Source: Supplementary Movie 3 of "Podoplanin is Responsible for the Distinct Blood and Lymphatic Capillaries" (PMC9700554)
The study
The authors culture human dermal blood endothelial cells (BECs) and lymphatic endothelial cells (LECs), alone or together, and test what the genes PDPN (podoplanin) and FLCN (folliculin) do in network formation and migration.

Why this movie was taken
It is the BEC-with-LEC condition of a wound healing assay; other movies pair cells of the same type or include knockdown cells. The two populations were seeded in the two wells of an insert on culture plastic and left 24 h to adhere, then the insert was removed to leave a cell-free gap. BECs carry a red dye and LECs a green dye; the colours mark cell type only. The matching figure lists both as luciferase RNAi controls; the movie caption says only BEC and LEC. Single narrow panel. The text says imaging was hourly for 48 h, but no clock or scale bar is visible, so the timing of this file is unsure. The first frame is almost black.

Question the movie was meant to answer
How do the red and green cells move after the insert is removed, and how are they distributed across the field over time?

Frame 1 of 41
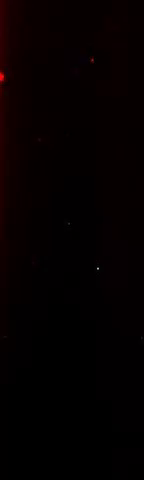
Two closely related human skin endothelia have been set facing each other across bare plastic: blood endothelial cells (BECs), which line blood capillaries, and lymphatic endothelial cells (LECs), which line lymphatics. Each normally forms a thin sheet held together by VE-cadherin junctions. When a sheet gains a free edge, cells there lose contact on one side, extend Rac- and actin-driven lamellipodia, grip the substrate through integrins and pull followers along through their junctions. With an insert, the edge is freed without crushing cells, so migration should owe little to injury signals. In the body the two vessel types stay largely separate, and podoplanin on LECs, which activates platelets through CLEC-2, is needed for that separation during development, though not in unchallenged adult mice (PMC8443399). This culture has no flow or platelets, so it tests what the endothelial cells do by themselves: close the gap, intermix, or stop or retreat on meeting. The dyes report lineage, not gene activity.

At this moment no spread cell can be outlined. BEC dye glows diffusely along one long side, probably from a BEC sheet at or just beyond the border, and one compact BEC-dyed spot sits on that border, probably part of an edge cell. No LEC signal is recognisable opposite. That fits an empty gap, but with so little in view this frame cannot fix the starting fronts.

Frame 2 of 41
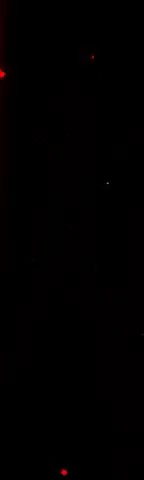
Neither endothelium has visibly begun to close the gap: no spread BEC or LEC can be outlined on the open plastic. The one compact BEC-dyed spot on the border stays where it was, so that part of the BEC edge, if it is one, is not yet advancing. The diffuse BEC-dye glow along the same border has narrowed and dimmed about fourfold, but with no cell edge moving this is not retreat. The loss is more likely scattered light or a change in exposure, so the glow is a poor guide to where the BEC front lies.

A second compact, bright spot of BEC dye has appeared at one end of the field, well away from that border. A crawling endothelial cell should be flattened and leave a traceable path, so this is more likely a loose, rounded cell or dye-loaded fragment that settled or drifted in.

A quiet start is plausible. In other endothelial sheets, newly freed edge cells need time to polarise, build lamellipodia and form new integrin adhesions before the front advances. These frames cannot show whether that is under way, and the absence of LEC signal says nothing yet about LEC motility.

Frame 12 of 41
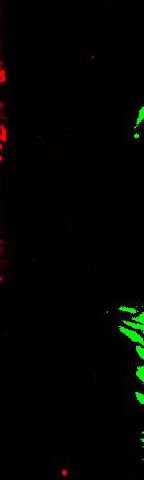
The LECs are now migrating into the gap. A cluster reaches the border at frame 8, and its tips then advance steadily, by about 4% of the field's width per frame, to roughly a sixth of the way across. The leading LECs are elongated toward open plastic, as expected of cells polarised by a free edge, probably with Rac-driven protrusion in front and myosin-driven retraction behind. Dark spaces separate many of them, suggesting loosely coupled leaders, although thin lamellae may hold too little dye to show.

The BECs lag: the spot on their border persists and enlarges in place, and several more patches appear beside it, but they barely extend inward. Some BECs were therefore probably at the border from the start. Unequal starting distances could explain when each population comes into view, but not this slow BEC advance.

A small, round LEC-dyed body enters at frame 7, ahead of any spread LEC, and covers almost a full field width along the gap in five frames, far faster than the crawling front and in uneven jumps, so it is probably loose and drifting. The isolated BEC-dye spot stays fixed, consistent with a stuck rounded cell or fragment. The populations have not met, so their contact cannot explain the difference.

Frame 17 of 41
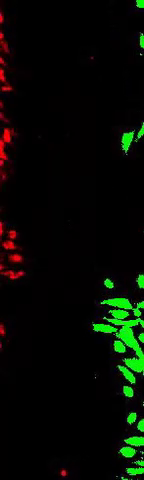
Both endothelia are now closing the gap, with the LECs still ahead. Their leading cell advances almost steadily from about a sixth to a third of the way across, while followers fill in behind and more LECs enter along the border.

The LEC cluster behaves as a loose stream. One edge LEC separates, shortens and moves partly along the gap, while a leader just below loses its long tail, probably by myosin-driven rear retraction. Dark spaces persist and neighbours shift relative to each other, so junctional pulling is probably weak or brief.

The BECs have accelerated, which corrects my earlier picture of a persistently slow front: one local group advances at roughly two thirds of the LEC leaders' pace, though other stretches of the BEC front barely move. Delayed or uneven activation of the BEC edge would explain this better than an inability to migrate. Nearly half the gap's width still separates the leaders, so neither population is yet responding to contact with the other.

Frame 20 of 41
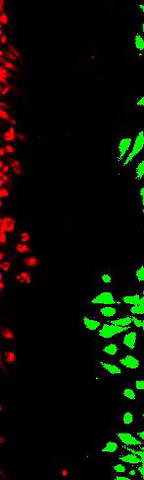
The BECs are now closing the gap faster than the LECs. Their most advanced local group moves in by about a tenth of the field's width, while the leading LEC's tip gains about 7%. This reverses the ranking in my last note and further supports delayed activation of the BEC edge. More BECs also appear along the border, some elongated toward open plastic, so more of this front is mobilising. BEC dye is often patchy around a dark centre, probably the nucleus, so thin lamellae may reach further than they appear to.

The LEC stream keeps loosening. One long LEC profile resolves into two separate bodies, probably overlapping cells pulling apart, as no mitotic rounding precedes the split. The leading LEC shortens from the rear while still advancing, consistent with rear retraction. Elsewhere, one LEC near the far end moves quickly while others stall.

About a third of the field separates the foremost cells, so contact cannot explain the LECs' slower pace.

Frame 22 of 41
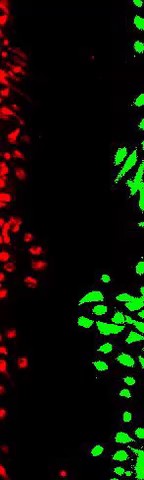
The two endothelia keep converging without meeting: the distance between their foremost cells falls from about a third of the field's width to a fifth. The BECs still lead in pace, but individual cells drive this. One BEC in the advanced group and another farther along the front each move inward nearly a tenth of the width, while close neighbours barely shift, so BECs also seem loosely coupled.

The LEC slowdown I noted belongs mainly to the leader, not the population. That cell blunts its pointed front and gains little, probably a pause in polarised protrusion, while a nearby LEC extends a long tip and almost draws level. Another LEC near the far end pulls ahead of its neighbours. Leadership therefore looks temporary.

A separate group of elongated LECs travels obliquely, mostly along the gap, with parallel long axes. Perhaps they align through contact with one another, since contact with BECs cannot yet be steering them.

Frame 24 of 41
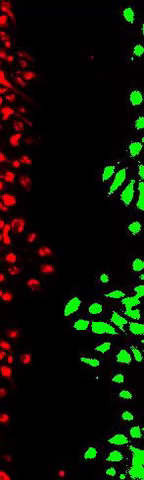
The LECs have regained the lead in pace, and one cell is responsible. The LEC whose long tip had nearly drawn level advances about a tenth of the field's width, roughly twice as far as the foremost BEC. Its front moves steadily, then its rear shortens sharply as the body swings oblique and compact, probably front protrusion followed by myosin-driven retraction. The former leader beside it gains little, so leadership has changed hands, as I suspected.

Measured across the gap, the foremost cells are now separated by only about a twentieth of its width, but they sit well apart along the fronts, so the populations have still not met. BEC progress is still led by two cells, with neighbours lagging.

LECs are also mobilising along much of their border, many as separate cells. The oblique LEC group keeps its parallel alignment but moves inward as well as along the gap, so "mostly along" understated its contribution to closure. Local alignment may coordinate these cells even where their dye profiles do not touch.

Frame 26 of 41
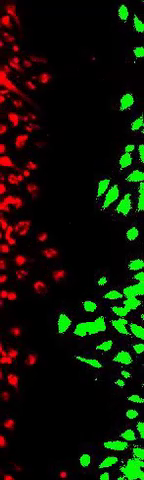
The two endothelia now interdigitate across the gap without touching. The foremost BEC advances by nearly a tenth of the field's width, putting it farther across than the leading LEC's tip, but a dark space of roughly a fifth of the width still lies between them along the gap. Another BEC farther up its front moves at least as far, while neighbours lag.

The leading LEC has turned: it travels about twice as far along the gap as across it, away from the nearest BECs. Its earlier oblique axis pointed this way, so persistent steering is the simpler reading. Repulsion would require undyed lamellae or a diffusible cue, and nothing here shows either.

Behind it, two LECs close the space between them until their dye profiles join, probably contact or overlap rather than fusion. Farther along, one small LEC becomes two similar bodies, each about half its dyed area, that draw apart. This could be a division, but no mitotic rounding is seen and a small cell breaking up would look the same at this stage, so any contribution of proliferation is unproven. Migration clearly dominates closure.

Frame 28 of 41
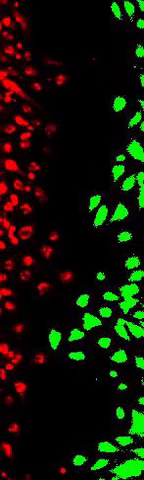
The leading LEC is now closing on a BEC, which weakens the repulsion reading. It keeps moving more along the gap than across it, while a BEC on the facing front advances toward it. The dark space between them shrinks from about a quarter of the field's width to under a tenth. The LEC had turned from one set of BECs toward another, so persistent steering remains the simpler explanation. Thin undyed lamellae may already touch, but no dye contact is visible.

BECs farther along the front now move fastest: two advance by about a tenth of the width, while the foremost gains roughly half that, so leadership shifts among BECs too.

The two joined LECs separate again, confirming brief contact or overlap rather than fusion. A nearby elongated LEC first retracts its rear while its tip holds, then advances, as expected when myosin contraction releases old adhesions. The small paired LECs keep drawing apart, still consistent with division.

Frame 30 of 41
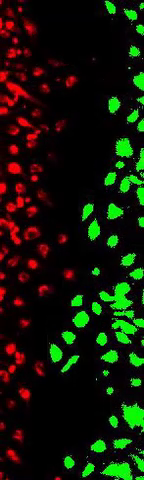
The closest LEC and BEC have stopped converging and now travel side by side along the gap, by about 10% and 7% of its width, with little movement across it. The dark space between them stays near 7%, and the BEC lengthens along its new path. Both turning edgeways fits contact guidance or contact inhibition through undyed lamellae, so my dismissal of a contact effect was too firm. The LEC was already heading this way, however, so only the BEC's turn is new. A neighbouring LEC swings from across the gap to oblique and follows, so LECs may also steer one another.

Elsewhere, BECs advance freely: one far up the front gains about 7% of the width and becomes foremost, while the former leader stalls before meeting any LEC. Pausing therefore needs no contact. A large triangular LEC loses its rear point and becomes oval while moving inward, probably rear retraction; early mitotic rounding is possible, but no division is visible.

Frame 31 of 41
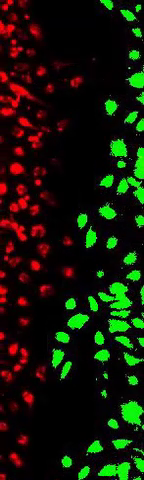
The closest LEC and BEC keep travelling together along the gap, but slowly, by about 3% of its width each, roughly half the LEC's earlier pace. The dark space between them changes little, at about 6%, and the LEC no longer moves toward the BEC side. Sustained parallel travel fits steering through undyed lamellae, although two independently persistent cells could do the same. The narrow LEC behind swings further into line with its neighbour, supporting local alignment among LECs.

Elsewhere, the populations still approach. Two LECs advance about 4% across the gap, one of them toward a nearly stationary BEC, leaving about 14% of the width between them. Farther up, a BEC advances about 3% while an LEC pair drifts inward and more strongly along the gap, narrowing another opposing space to about a tenth. No dye profiles touch.

The large LEC that had become oval lengthens again without dividing, so rear retraction followed by renewed spreading now looks likelier than mitotic rounding.

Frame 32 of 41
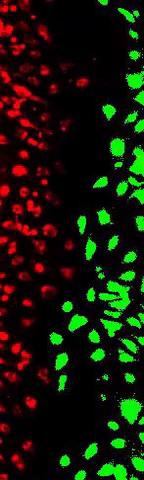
The LECs beside the closest BEC keep migrating while that BEC nearly stops, so the matched run along the gap has broken down. The narrow LEC aligns almost parallel to the gap and slides about 9% of its width along it, whereas the BEC gains about 2%. The LEC just behind shifts about 3% away from the BEC side. This weakens my case for mutual steering: the LECs persist without a moving partner, although the shift away could still reflect contact through undyed lamellae. No dye profiles touch.

Closure now comes from scattered cells on both sides. The foremost BEC and several LECs each advance about 4% across the gap. One LEC travels mostly along the gap beside a stationary BEC, while another moves along it in the opposite direction, so no shared guidance axis is apparent.

Deeper in the LEC stream, a blunt-fronted LEC narrows to a pointed tip and extends a second lobe sideways, probably competing protrusions as it chooses a direction. The two small bodies that split from one LEC have dwindled to about half their size at separation instead of spreading, so a cell breaking up or losing dye now looks likelier than a division.

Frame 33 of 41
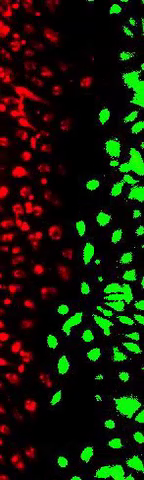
The LEC that had aligned with the gap now slips past its slower BEC neighbour and turns inward, travelling about 11% of the field's width along the gap and 4% across it, while the BEC moves about 4% the same way. The LEC heads into open space on the BEC side, so any contact effect on it was brief; persistent migration remains the simpler explanation.

A different encounter is more suggestive. Farther up, a front-line BEC stops advancing and moves about 6% along the gap, drawing beside another BEC that shifts slightly back from the LECs. An adjacent LEC moves the same way more slowly. Contact through thin undyed lamellae could have deflected the BECs, but ordinary turning is possible and no dye profiles touch.

Behind the front, the two-lobed LEC keeps both projections, supporting unresolved competing protrusions, although an overlapping cell could add the second lobe. A broad leading LEC narrows into a curved body as it advances, probably by contracting its sides and rear. One member of the joined LEC cluster separates, again indicating contact or overlap, not fusion.

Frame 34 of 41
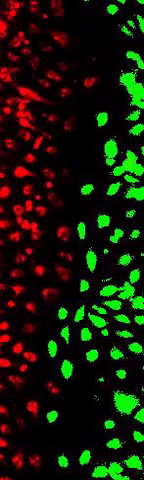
The BECs and LECs are beginning to interleave. The inward-turning LEC runs on about 13% of the field's width along the gap, still edging toward the BEC side, and shortens into an oval, probably by rear contraction. The BEC it passed moves inward by about 5% into the space behind it, between two LECs. The upper of these, which led the LEC front earlier, keeps backing away and is now about 9% behind its position at frame 29. Farther up, another BEC advances about 6% toward a nearly stationary LEC. Proximity therefore does not stop BECs advancing, although an LEC may be giving way to one; no dye profiles touch, and any block at true contact remains untested.

The LECs also reveal two misread shapes. The curved leading body resolves into two elongated cells, so overlap or an undetected division explains it better than one contracting cell. The two-lobed LEC smooths into an oval beside a small separate body, making overlap or fragment release likelier than competing protrusions. The joined cluster loosens further, leaving a thin dye link between two LECs, probably a retraction tether or lingering contact. The two small bodies from the earlier split have almost vanished.

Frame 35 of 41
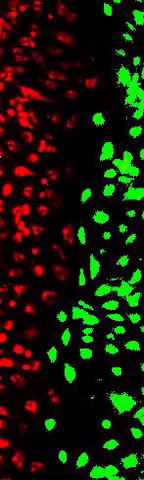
One LEC in the stream could be dividing, but the evidence is weak. An upright oval becomes two similar, smaller bodies, one above the other, joined by a thin bridge of dye. Late cytokinesis, when the actomyosin ring has pinched the cell and a midbody bridge remains, would look like this. But no mitotic rounding is seen, the total dyed area hardly changes, and a single stretched cell with little dye in its waist would look the same.

Just above, a broad LEC moves inward until its dye profile joins a neighbour's, again contact or overlap. The dye link between the two older LECs broadens, so lingering contact now looks likelier than a retraction tether.

Midway along the front, a BEC lengthens along the gap and moves inward, leaving a space of about 3% of the field's width from an LEC. Nearness alone still does not stop it. The foremost BEC stalls. Nearer the far end, interleaved BECs and LECs mostly slide along the gap, and the former lead LEC backs off a further 2%, so the space between it and the BEC that moved in widens from about 9% to 12%.

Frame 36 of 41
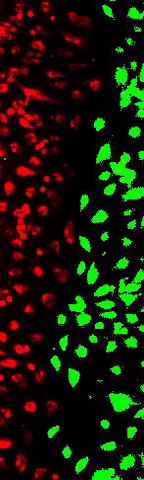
The two small LEC bodies that were joined by a bridge now lie apart: the bridge is gone, and both shift away from the BEC side, by about 8% and 4% of the field's width. A cut midbody and respreading daughters would fit, but each body holds about half the original dyed area, so one cell with a poorly labelled middle is not excluded.

The older dye link between two LECs also breaks, leaving a short forked stub on one cell, so that contact was temporary.

Along the front, several leading LECs now slide along the gap and slip back from the BECs by 2–3%. For the LEC that led earlier this is no sudden turn: it has been backing away since frame 29, by about 13% of the width in all. The LEC now reaching farthest toward the BEC side also starts back, as a BEC comes down the gap behind it. Another, beside the lengthened midway BEC, tilts as it moves. That BEC barely advances, while BECs farther up still gain about 2–6%. Contact through undyed lamellae could be turning these LECs, but some have no close BEC and ordinary turning remains possible. No BEC and LEC dye profiles touch.

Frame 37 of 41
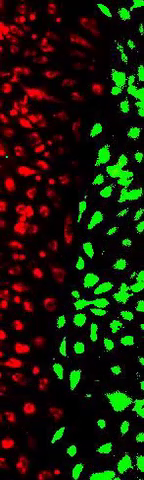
The LECs are still making and breaking contacts, and one of these changes argues against a division. The two small LEC bodies now appear as a single upright rod, about as large as both together and as the cell they came from. Sister cells could touch again, but one cell with a poorly labelled waist, or overlapping cells, fits better.

Just above, the forked LEC resolves into a small body and a larger one, and the larger joins a neighbouring oval LEC through a thin strand. Those two were separate before, so the strand reflects contact or meeting protrusions, not cytokinesis.

Along the front, the midway BEC lengthens further with little advance, while the LEC near its tip stretches almost parallel to it. Mutual alignment through undyed lamellae is plausible. Near the lower end, a BEC moves inward about 3% behind the LEC that had reached farthest across, and the LEC falls back about 4% as the space between them narrows from about 11% to 7%. No dye profiles touch. At the far upper end, a BEC still gains about 4% of the width across open space.

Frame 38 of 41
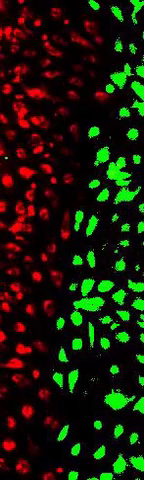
A BEC and an LEC near the upper end have come closer than any earlier pair. The BEC stretches across the gap and moves inward about 3% of the field's width, though farther, about 5%, along the gap, while a small LEC moves about 4% toward it. Their dye profiles now almost abut, so undyed lamellae probably overlap. Neither has visibly recoiled, but one interval cannot show what contact does.

Near the lower end, the BEC that followed a retreating LEC comes within about 4% of the width, alongside it. The LEC keeps backing away, by another 3%, and the BEC now shifts back about as far, as expected if each inhibits the other's protrusion.

Midway, the elongated BEC stops advancing. The LEC beside it shortens into an oval and shifts about 7% along the gap, so their parallel alignment was brief and weak evidence of mutual steering.

Deeper among the LECs, the two cells joined by a strand draw together into one broad profile, probably crowding or overlap rather than fusion. The upright rod narrows and lengthens without a waist, further weakening the case for division. A nearby LEC with a hole in its dye becomes two small bodies; division is possible, but uneven labelling or overlapping cells would look similar.

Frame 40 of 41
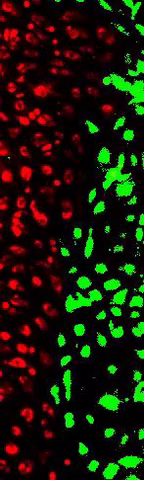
Two close BEC–LEC encounters end in separation, but in different ways. Near the lower end, the LEC moves a further 4% of the field's width away from the BEC side and the BEC backs off about 2%, while they pass in opposite directions along the gap by about 9% each. The space between them opens from about 4% to 11%, and because both give ground, contact inhibition through undyed lamellae fits well. Near the upper end, where two profiles almost abutted, the BEC moves about 9% along the gap and the small LEC about 6% the opposite way. The BEC was already heading along the gap, still gains about 4% across it, and the LEC shifts about 2% farther in, so these two slide past each other and repulsion is not needed.

Midway, the long BEC also shortens and moves away along the gap from two LECs heading the other way. Neither population overruns the other, leaving a narrow, uneven boundary.

Among the LECs, the upright rod becomes one compact body, which leaves no case for a division there. The broad LEC profile probably gains a rounded neighbour at one end while a cell at its other end becomes distinct again, supporting temporary overlap rather than fusion. The retreating LEC near the lower end develops a waist, but division is not established.

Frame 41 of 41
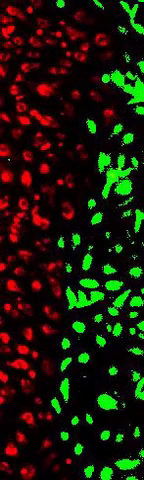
The LECs are redistributing along the border more than advancing through it. Several front cells near the lower end slide the same way along the gap, one by about 8% of the field's width, while most shift inward by 3% or less. Their foremost cells now lie about 4% short of the farthest reach of the LEC front, at frame 35. Their BEC neighbours barely advance, so crowding or contact through undyed lamellae may be turning LECs sideways, though the cells that slid freely earlier show that they need no contact to do so.

Midway, a long LEC shortens and moves along the gap by about 12%, leaving a dye-labelled fragment behind its shortened rear, most likely a tail that tore off during myosin-driven retraction. The waisted LEC near the lower end is apparently replaced by two similar, smaller bodies about 13% of the width apart, so division is plausible, but the earlier split that rejoined shows that a second body need not mean a second cell.

The movie ends with BECs and LECs closely apposed along an uneven boundary, with little intermixing. Closure came from loosely coupled migration on both sides; whether contact maintains the boundary remains unresolved.

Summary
The gap is closed by two loosely coupled endothelia, mainly through migration of individual cells, though proliferation remains possible. Free-edge cells in such sheets usually protrude with actin-driven lamellipodia, grip through integrins and retract with myosin; these molecules are inferred here. Exact hours are uncertain, so times are frame numbers.

Early on, few cells are visible (frames 1–2), and LECs enter from frame 8. LECs lead through frame 17 as an elongated, shifting stream, while most BECs start late. BECs accelerate by frame 20, and leadership then passes between cells on both sides (frames 22–28). From frame 30, cells near the opposite population often turn along the gap, but some also do so in open space. The fronts interleave slightly from frame 34. Midway, both fronts then nearly stop, while BECs at the upper end keep crossing open space. Lower down, leading LECs fall back: one by about 14% of the field's width (frames 29–37), another by about 13% (frames 35–40). By frame 41, BECs and LECs span the gap and face each other along a narrow, uneven border. Temporary LEC clusters repeatedly separate, and no division is established: one apparent split rejoins (frames 35–37) and another dwindles to specks (frames 25–34).

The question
BECs and LECs both move inward from opposite borders and end as adjacent populations with little intermixing. LECs lead early (frames 12–17), then BECs catch up (frames 20–31). The border is not a straight midline: in frame 41, BECs reach farther across near the upper end, where the LEC front lies farther back, whereas LECs reach farther toward the BEC side lower down. Late movement is often along the border (frames 36–41).

The paper's same-type movies give a comparison. Seven frames after opposing fronts first come within about 14% of the width, they have crossed along 79% of the front in BEC–BEC and 22% in LEC–LEC, but nowhere in the stretches that can be followed that long here. In the two movies with folliculin-knockdown BECs facing LECs, fronts cross along 47% and 75%. A later analysis of the same group's assays also reports a sharp BEC–LEC boundary and mixing of like cells (PMC10258918). These are single fields, denser and meeting earlier, so the comparison supports but does not prove a cell-type effect. The movie answers distribution clearly, but motion only partly: starting fronts are invisible, and dye may miss lamellae. Whether contact keeps the populations apart remains unresolved.

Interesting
First, approaching BECs and LECs may deflect each other. The best case is near the lower end: an LEC and BEC come within 4% of the width, then both give ground (frames 37–40). The closest pair, near the upper end, instead slides past (frames 38–40), and free cells also turn, so confidence is moderate at most. Membrane labels, faster imaging and comparison with same-type encounters could test this. Eph–ephrin signalling drives repulsion between unlike cells in other cultures (PMC5550979) and could be blocked here. Folliculin loss makes mouse venous endothelium express the lymphatic regulator Prox1 (PMC7725783), so weakened recognition could explain the mixing in the knockdown movies.

Second, BECs mobilise later than LECs, then briefly outpace them (frames 12–20). In the LEC–LEC movie one side also enters many frames before the other, so unequal starting distance or density may be enough. I am fairly confident of the order in this field, not of a cell-type difference. Replicates with matched density, visible starting edges and Rac reporters would test it.

Third, one unusually broad LEC profile near the lower end (frames 29–41) stays over three times the typical LEC area and moves inward without splitting. It could be a polyploid or senescent cell, an unusually bright one, or several overlapping cells. Confidence in its persistence is fairly high, in its identity low. Its outline shrinks late, as do LEC profiles generally (by about 30% from frame 30 to 41), so late LEC shape changes may partly reflect fading dye. Nuclear and membrane labelling, DNA content and senescence markers would distinguish these.

